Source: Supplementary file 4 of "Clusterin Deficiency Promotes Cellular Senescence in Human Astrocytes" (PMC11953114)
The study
The authors use siRNA to lower clusterin (CLU), a glycoprotein, in two human astrocytic cell lines: CCF-STTG1 astrocytoma cells (CCF) and SV40-immortalized non-transformed human astrocytes (INHA). Cells given CLU siRNA (siCLU) are compared with cells given non-targeting siRNA (siNC).

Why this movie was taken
To follow the transfected cultures live on a CytoSMART Lux2 Duo Kit time-lapse platform. The text describes monitoring three days after transfection. There is one unlabelled panel of transmitted light in grey, with no fluorescent marker. The caption gives no cell line or treatment; four videos would fit two lines times two siRNAs, but which one this is remains unsure. Cells were reverse transfected, meaning siRNA is given as they are plated. No clock or scale bar is visible in the two frames seen, and the frame interval is not stated. The file has 807 frames.

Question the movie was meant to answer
How do cell number, shape and behaviour in this culture change over time after siRNA transfection?

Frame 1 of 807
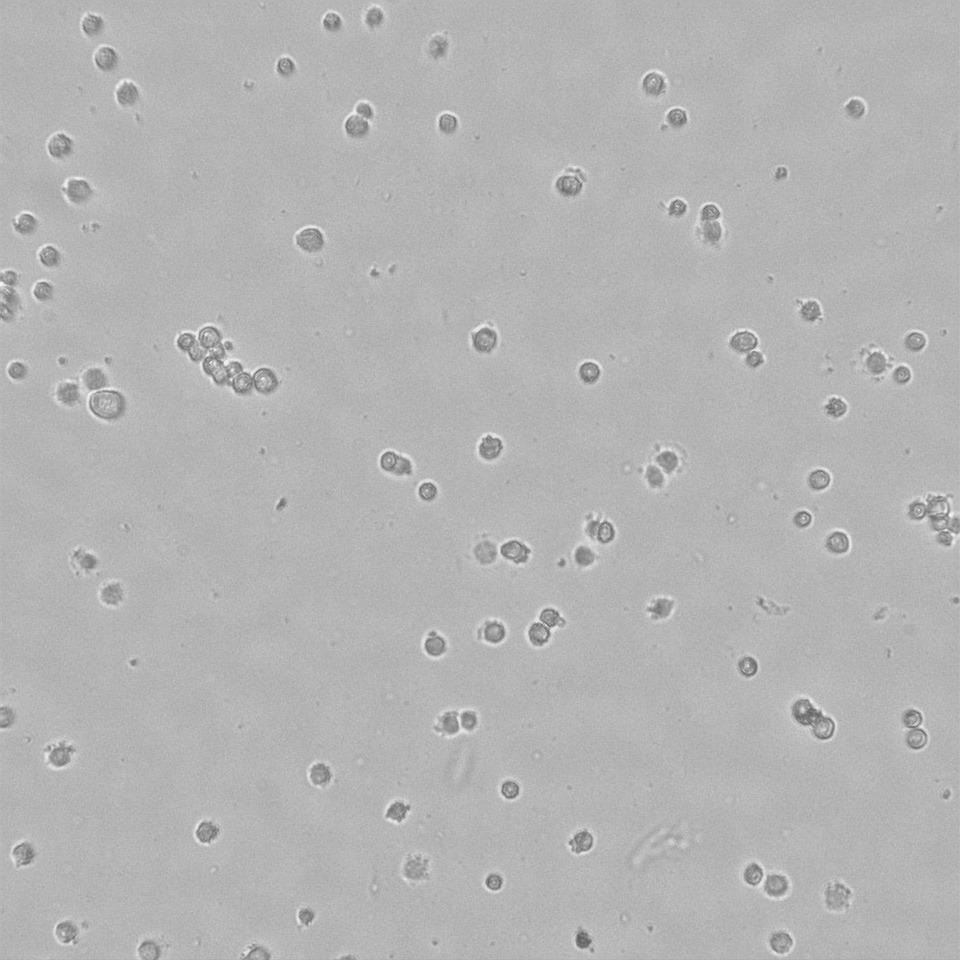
These are human astrocytic cells, either astrocytoma or immortalized astrocytes, at what looks like the very start of culture life. Nearly all of the roughly 85 cells in view are spheres, single or in small clumps, with almost no spread, polarized cells. This fits cells freshly detached and reseeded, as reverse transfection requires: without adhesions to pull against, cortical actomyosin tension rounds the cell up. Some cells carry a ragged fringe of small protrusions, probably blebs or the first ruffles and filopodia probing the substrate, while others remain smooth-edged. The scattered fragments are probably debris from cells damaged in handling. Death could also produce rounded, blebbing cells, and one still frame cannot separate the two; cells that go on to flatten would rule it out.

Normally, integrins engage matrix proteins adsorbed to the plastic, Rac- and Arp2/3-driven lamellipodia spread the cell, and migration and division follow. Clusterin is a largely secreted chaperone glycoprotein, and in other cells its intracellular forms restrain Bax-dependent apoptosis. If siCLU was given at this plating, RISC has barely begun to cut CLU mRNA and the protein should still be present; if the cells were transfected three days earlier and replated for imaging, knockdown could already be in force. The test is whether these cells attach, spread and multiply, or are lost.

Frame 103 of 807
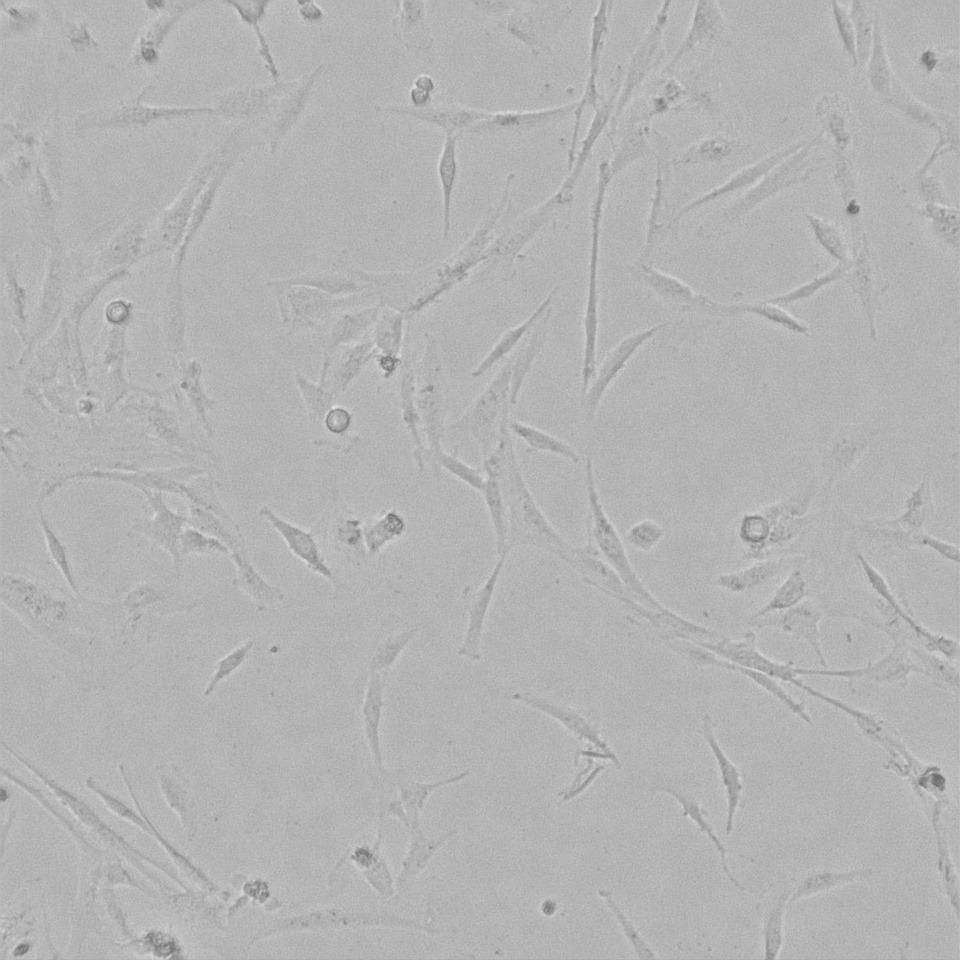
The rounded cells of the first note were mostly viable: they attach, spread and polarize, so widespread death is ruled out as the cause of their shape. Thin lamellae surround some cells by frame 9, and by frame 29 many are flat or short spindles while others stay round. Probably integrin adhesions formed first and Rac-driven protrusion flattened the cells. The recording then breaks: at frames 31 and 33 the whole field is replaced and no cell can be matched, so an unknown time was lost. By 33 most cells are long and bipolar, as expected once Rho-dependent contraction and microtubules draw them out, but the speed of that step was not recorded.

After the break the change is gradual: cells migrate, re-form their processes and line up end to end in strands, perhaps through contact guidance along neighbours. Smooth, round cells now sit among the spread ones, and tight round pairs appear at frames 86 and 103. These are probably mitotic cells and new daughters, though detachment could look similar. A few dark, granular bodies stay compact and are probably dead cells or debris. Without a known treatment, none of this can be tied to clusterin.

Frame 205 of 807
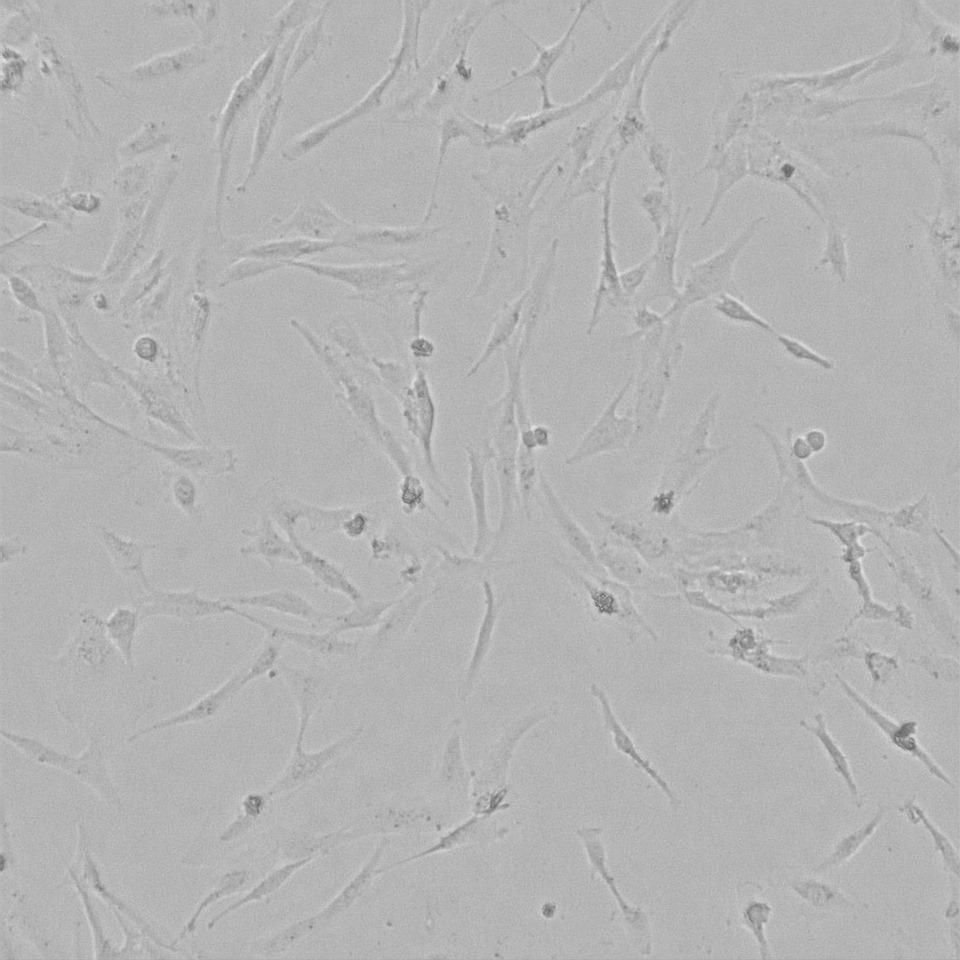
The culture is now both growing and losing cells, while its spread cells keep rearranging. The long end-to-end strand holds until about frame 154, then breaks into separate spindle cells by frames 171 to 188, so the contacts in it were temporary. Cells have moved into some open areas. Tight, smooth round pairs at frame 205 are probably recent divisions, and density looks slightly higher, though migration through the field could also raise it.

One cell is lost from what looks like mitosis. It is already round before frame 103, carries a bar that turns but never splits from about 117 to 137, bursts into beads by 139 and stays as a dark granular body: probably apoptosis after a stalled metaphase. A neighbour with a similar bar at 127 to 137 has given way to spread cells by 147, so the stall is not general. Round shape alone therefore does not promise division. Other dark, knobbly bodies become more common from frame 171, their clustered lobes suggesting apoptotic blebbing, although debris or detached clumps could look similar. Several sit against spread cells, which may carry or engulf them. Such losses can occur in either siRNA group, so they do not identify a clusterin effect.

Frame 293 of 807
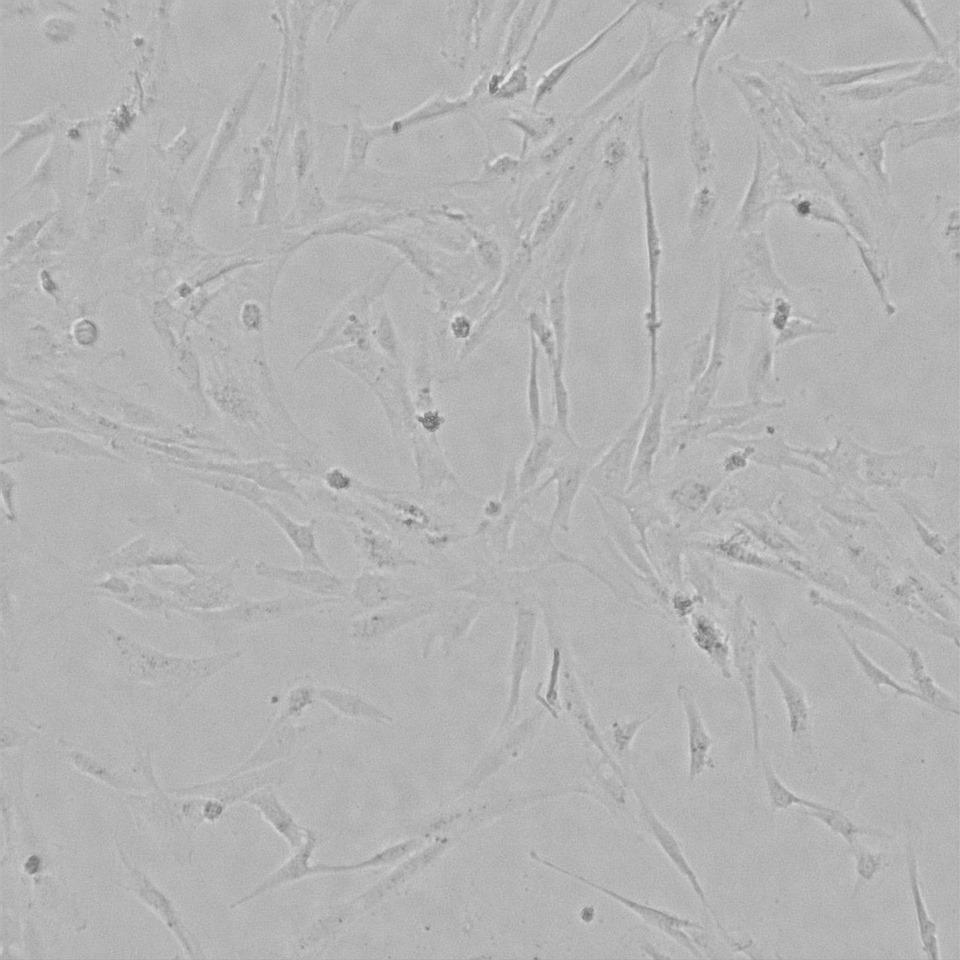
Cells continue to divide while the sheet fills and reorganizes. One spread cell beside a dark granular body rounds up by frame 220, with a faint bar across it that is probably a metaphase plate; it is a pair by 225, and by frame 234 spread cells occupy the spot again. Two tight round pairs at frame 264 are gone by 278, with spindle-shaped cells nearby. This quick turnover fits mitotic rounding, when cortical tension rises and adhesions loosen, followed by daughters respreading, and it makes death or detachment less likely for those cells.

The dark bodies behave differently: several persist throughout without spreading, and some shift along with spread cells. That suggests remains stuck to or engulfed by living cells, so their growing number should not be read as a death rate, since lasting remains accumulate.

Cells now form more aligned bands and converge on a pale central patch, probably through contact guidance and mutual traction, though large gaps remain. Nothing here identifies the siRNA.

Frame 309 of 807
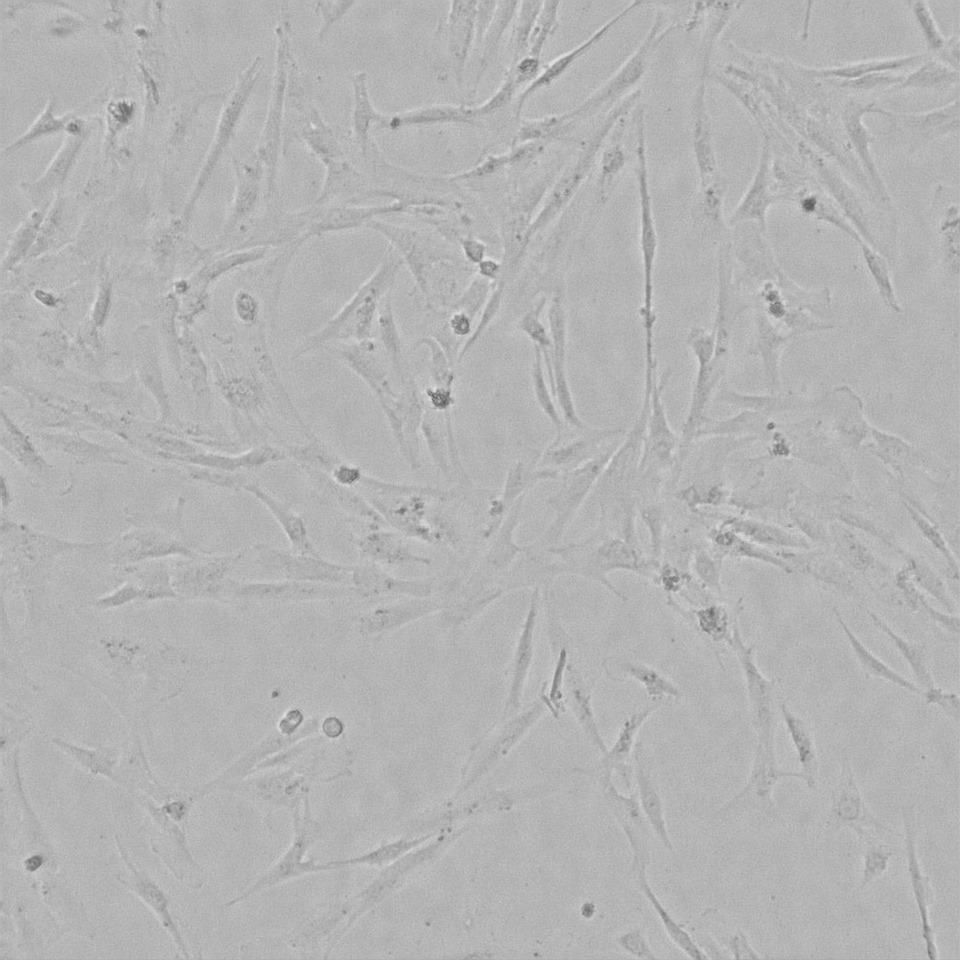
The culture is actively proliferating, and one division can be followed almost from start to finish. A round cell with a faint bar across it at frame 293, probably a metaphase plate, is a tight pair by frame 296. By frame 301 the pair is losing its roundness, and spindle-shaped cells occupy the spot by frame 309. The split is fast and respreading slower, as expected if actomyosin cleaves the cell before daughters rebuild integrin adhesions.

Elsewhere a spread cell rounds up by frame 304 and is a pair by 309. Among neighbouring cells, one rounds by 301 and becomes two-lobed by 309, beside a second round cell, perhaps a sister entering mitosis nearly in step.

Between divisions, cells repolarize: one elongated cell shortens, turns and advances behind a thin fringe, probably a lamellipodium. The central patch keeps rearranging, and dark bodies mostly persist, some shifting with neighbouring cells. Proliferation alone does not reveal the siRNA.

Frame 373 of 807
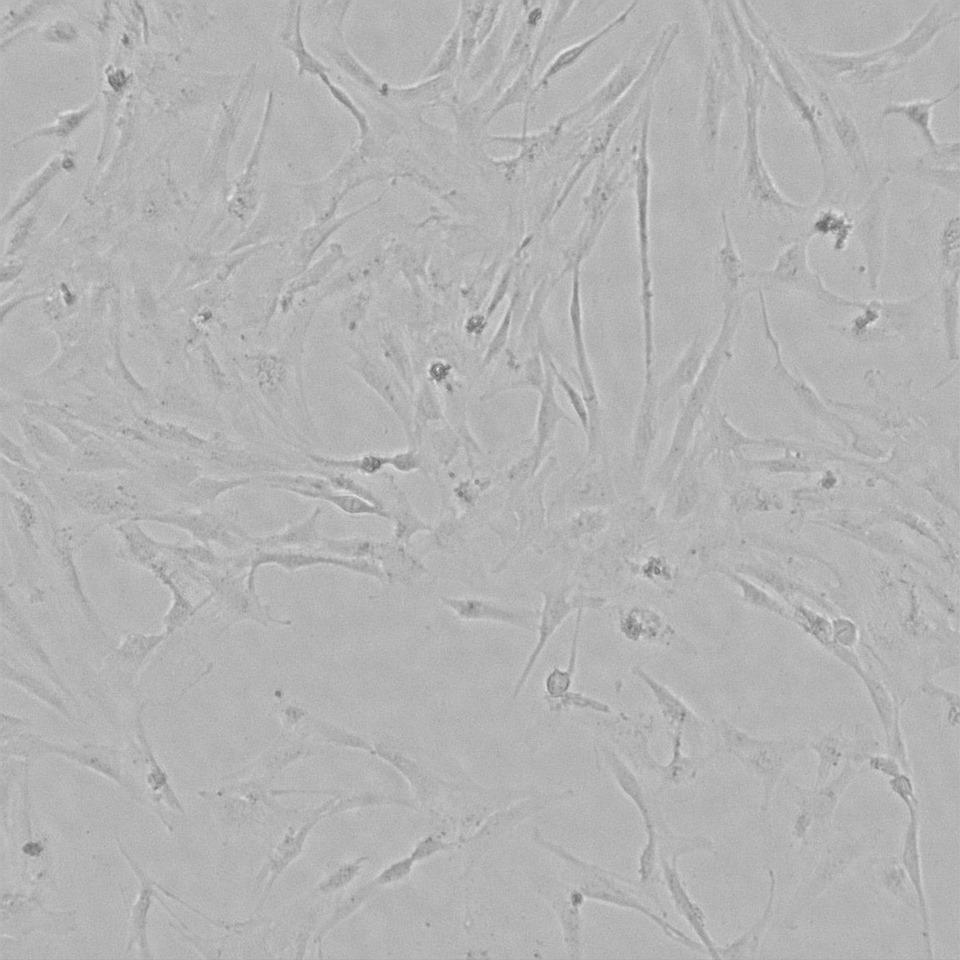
The culture is proliferating briskly, with divisions scattered through the sheet. Two neighbouring cells have rounded by frame 321; one is a pair by 331 and the other by 337, and spread cells replace the group between 341 and 352. Three tight pairs appear at 341, and one, beside the central patch, has lost its roundness by 352. Near-neighbour timing may reflect sisters sharing a cycle.

Rounding does not always resolve so quickly. One round cell beneath the patch persists from about 347 to 373, with a faint bar across it from 353 to 369, so it is probably held in metaphase. Another, rounded against old dark bodies from 345 to 355, bursts into ragged lobes by 357, but angular lamellae spread from them by 361 to 363 and flat cells lie on either side of the dark clump by 371. It probably divided with vigorous blebbing, and the clump is older remains that the daughters pulled together. Ragged lobes are therefore not enough to call a death.

A long thin cell loses its visible junction with the patch by 341 but remains extended, so its own adhesions probably hold it. The adjacent gap persists: cells gather in bands rather than covering the surface evenly. None of this identifies the siRNA.

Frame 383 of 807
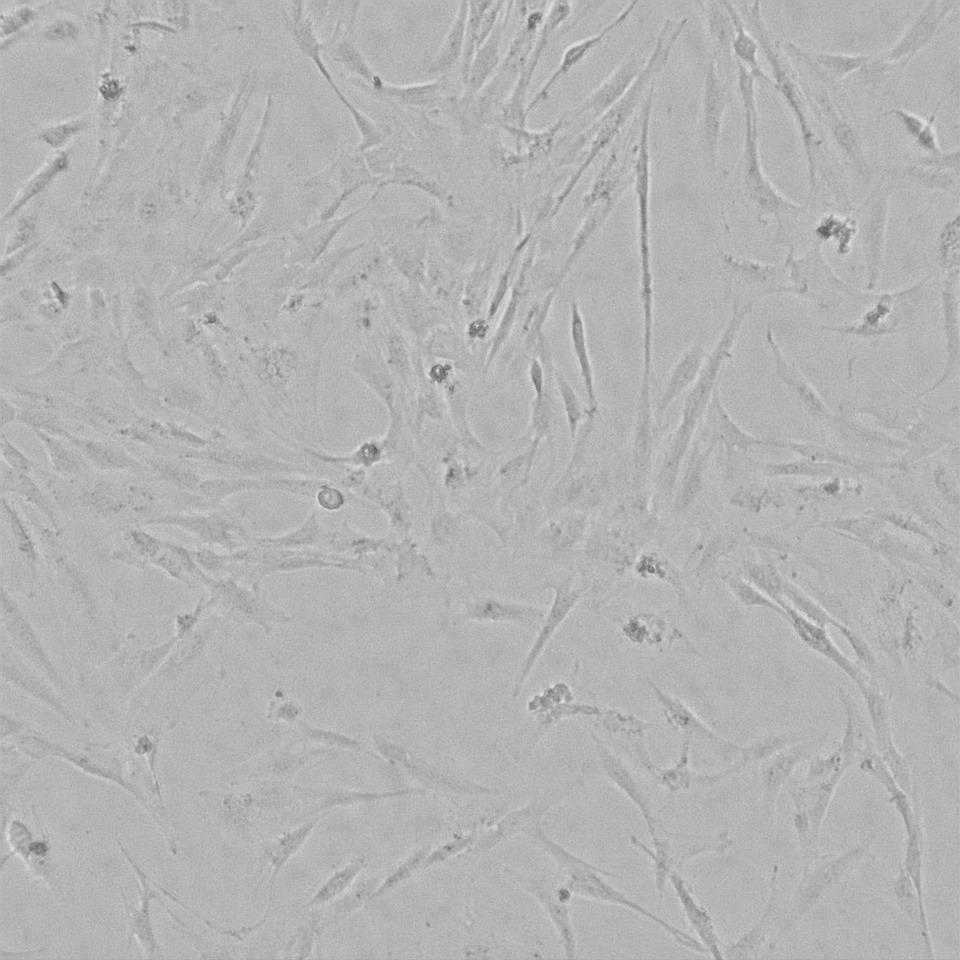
Ordinary divisions and one troubled mitosis now appear side by side. The persistent round cell beneath the central patch stays smooth and tethered by a thin process through frame 379, breaks into two or three lobes by 381, and is a row of blebs by 383. The bar seen earlier shows it had probably entered mitosis, and it has been round for more than 30 frames. This could be apoptosis, in which caspase-activated ROCK drives actomyosin contraction that forces blebs outward; in other cells, Mcl-1 is destroyed gradually during a long mitosis and so times such deaths (PMC6120658). It could equally be a late division whose daughters bleb before they spread.

Other dividing cells pass through rounding much faster. Toward the right edge, a spread cell is round by 375, a pair by 380, and elongated again by 383. In the right-hand band, a round cell with a faint bar is a pair at 376, and spindle cells occupy its place by 380. Left of the patch, a spindle cell swells by 377 and is round by 381 with a bar across it, so it is probably in metaphase. The siRNA remains unidentified.

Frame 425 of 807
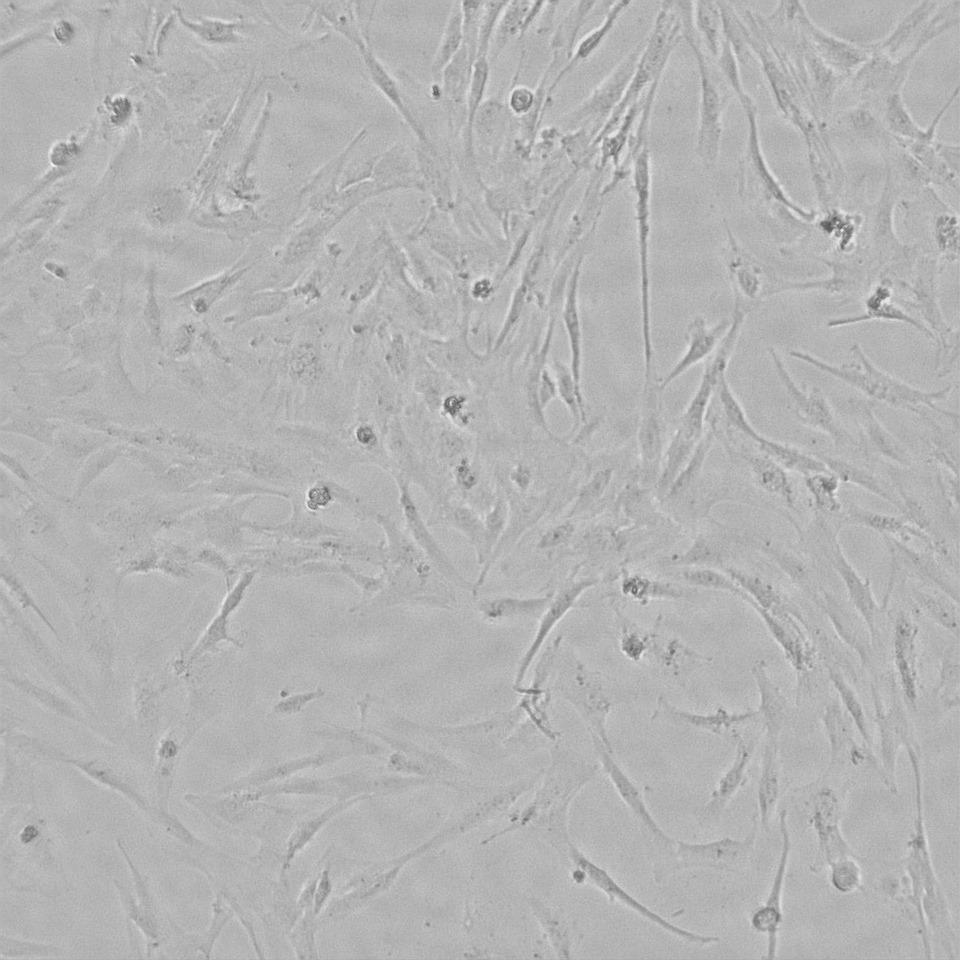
Division continues, and several daughters are lobed before they spread, so lobing alone is not a sign of death. Beside the central patch, a ragged pair at frame 404 gives way to spindle cells by 411. In the right-hand band, a cell round at 397 becomes a dark lobed body at 404, then spread cells. Blebbing probably releases cortical pressure while daughters rebuild adhesions. A clearer division, near the lower edge, runs from one round cell at 397 to a pair at 404 and elongated cells by 425.

The blebbed cluster bordering the lower gap now has an answer: it shrinks by 391, and by 397 to 404 thin, flat cell processes spread from its place around a few old dark rods. A slow, abnormal mitotic exit therefore fits better than apoptosis, though a neighbour spreading over dispersed remains is possible.

Another cell, left of the patch, stays smooth and round with a bar across it until 421, some 40 frames after rounding, and is lobed at 425. It was probably stalled in metaphase; death or very late division remains open. Spread cells now arch along the lower gap's edge, probably following their neighbours. The siRNA remains unidentified.

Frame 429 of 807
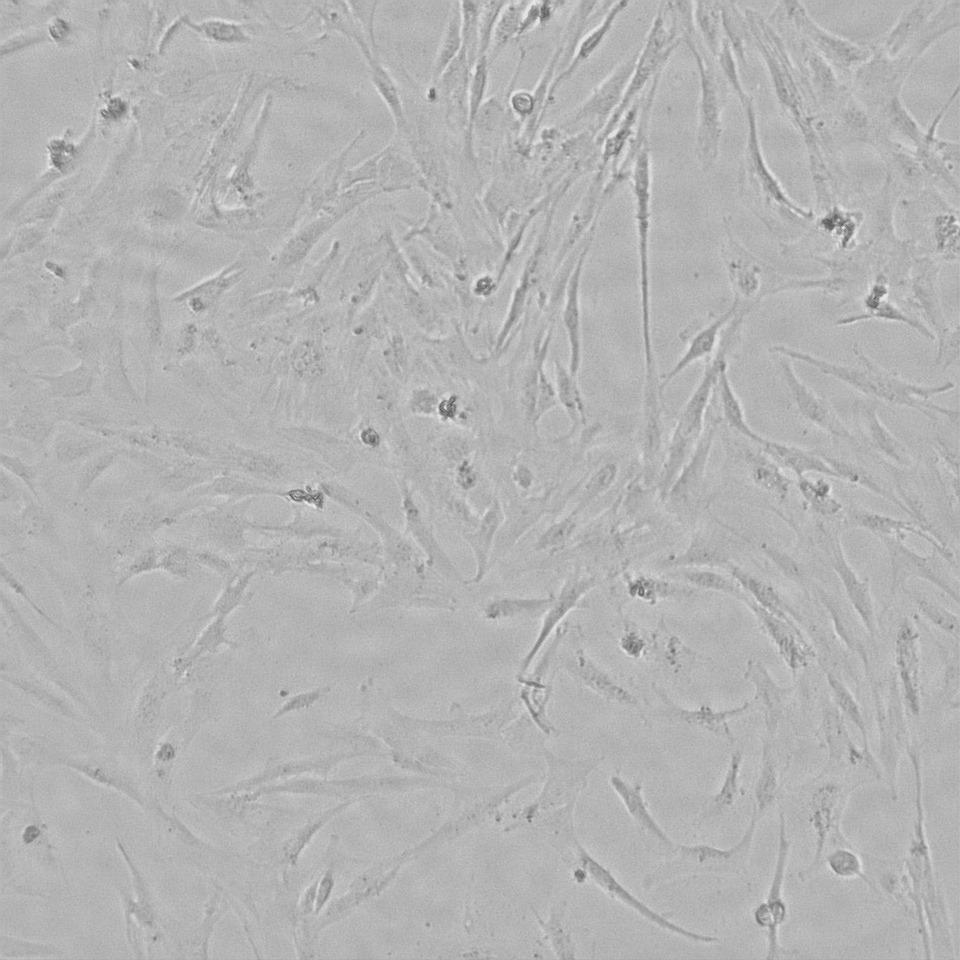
The cells are dividing and remodelling their adhesions at the same time. Near the lower edge, a round cell held between two long, thin processes becomes a tight pair by frame 427 and is still paired at 429, so it has probably just completed furrowing. The retained processes probably keep mitotic cells anchored and guide respreading.

Left of the central patch, the lobed cell from my last note collapses: it is compact and very dark by 427, then a jagged dark body drawn out between the spread cells on either side at 429, with no lamella leaving it. After such a long round phase with an unsplit bar, this favours death in mitosis, the remains being pulled by neighbours, over a late division. Near the upper left corner, another lobed cell grows more ragged, and its fate is open.

In the lower gap, a spindle cell loses its thin link to a granular neighbour by 427 and its end shortens to a blunt tip. Probably adhesions there failed and actomyosin pulled the tail in; the neighbour elongates separately. The siRNA remains unidentified.

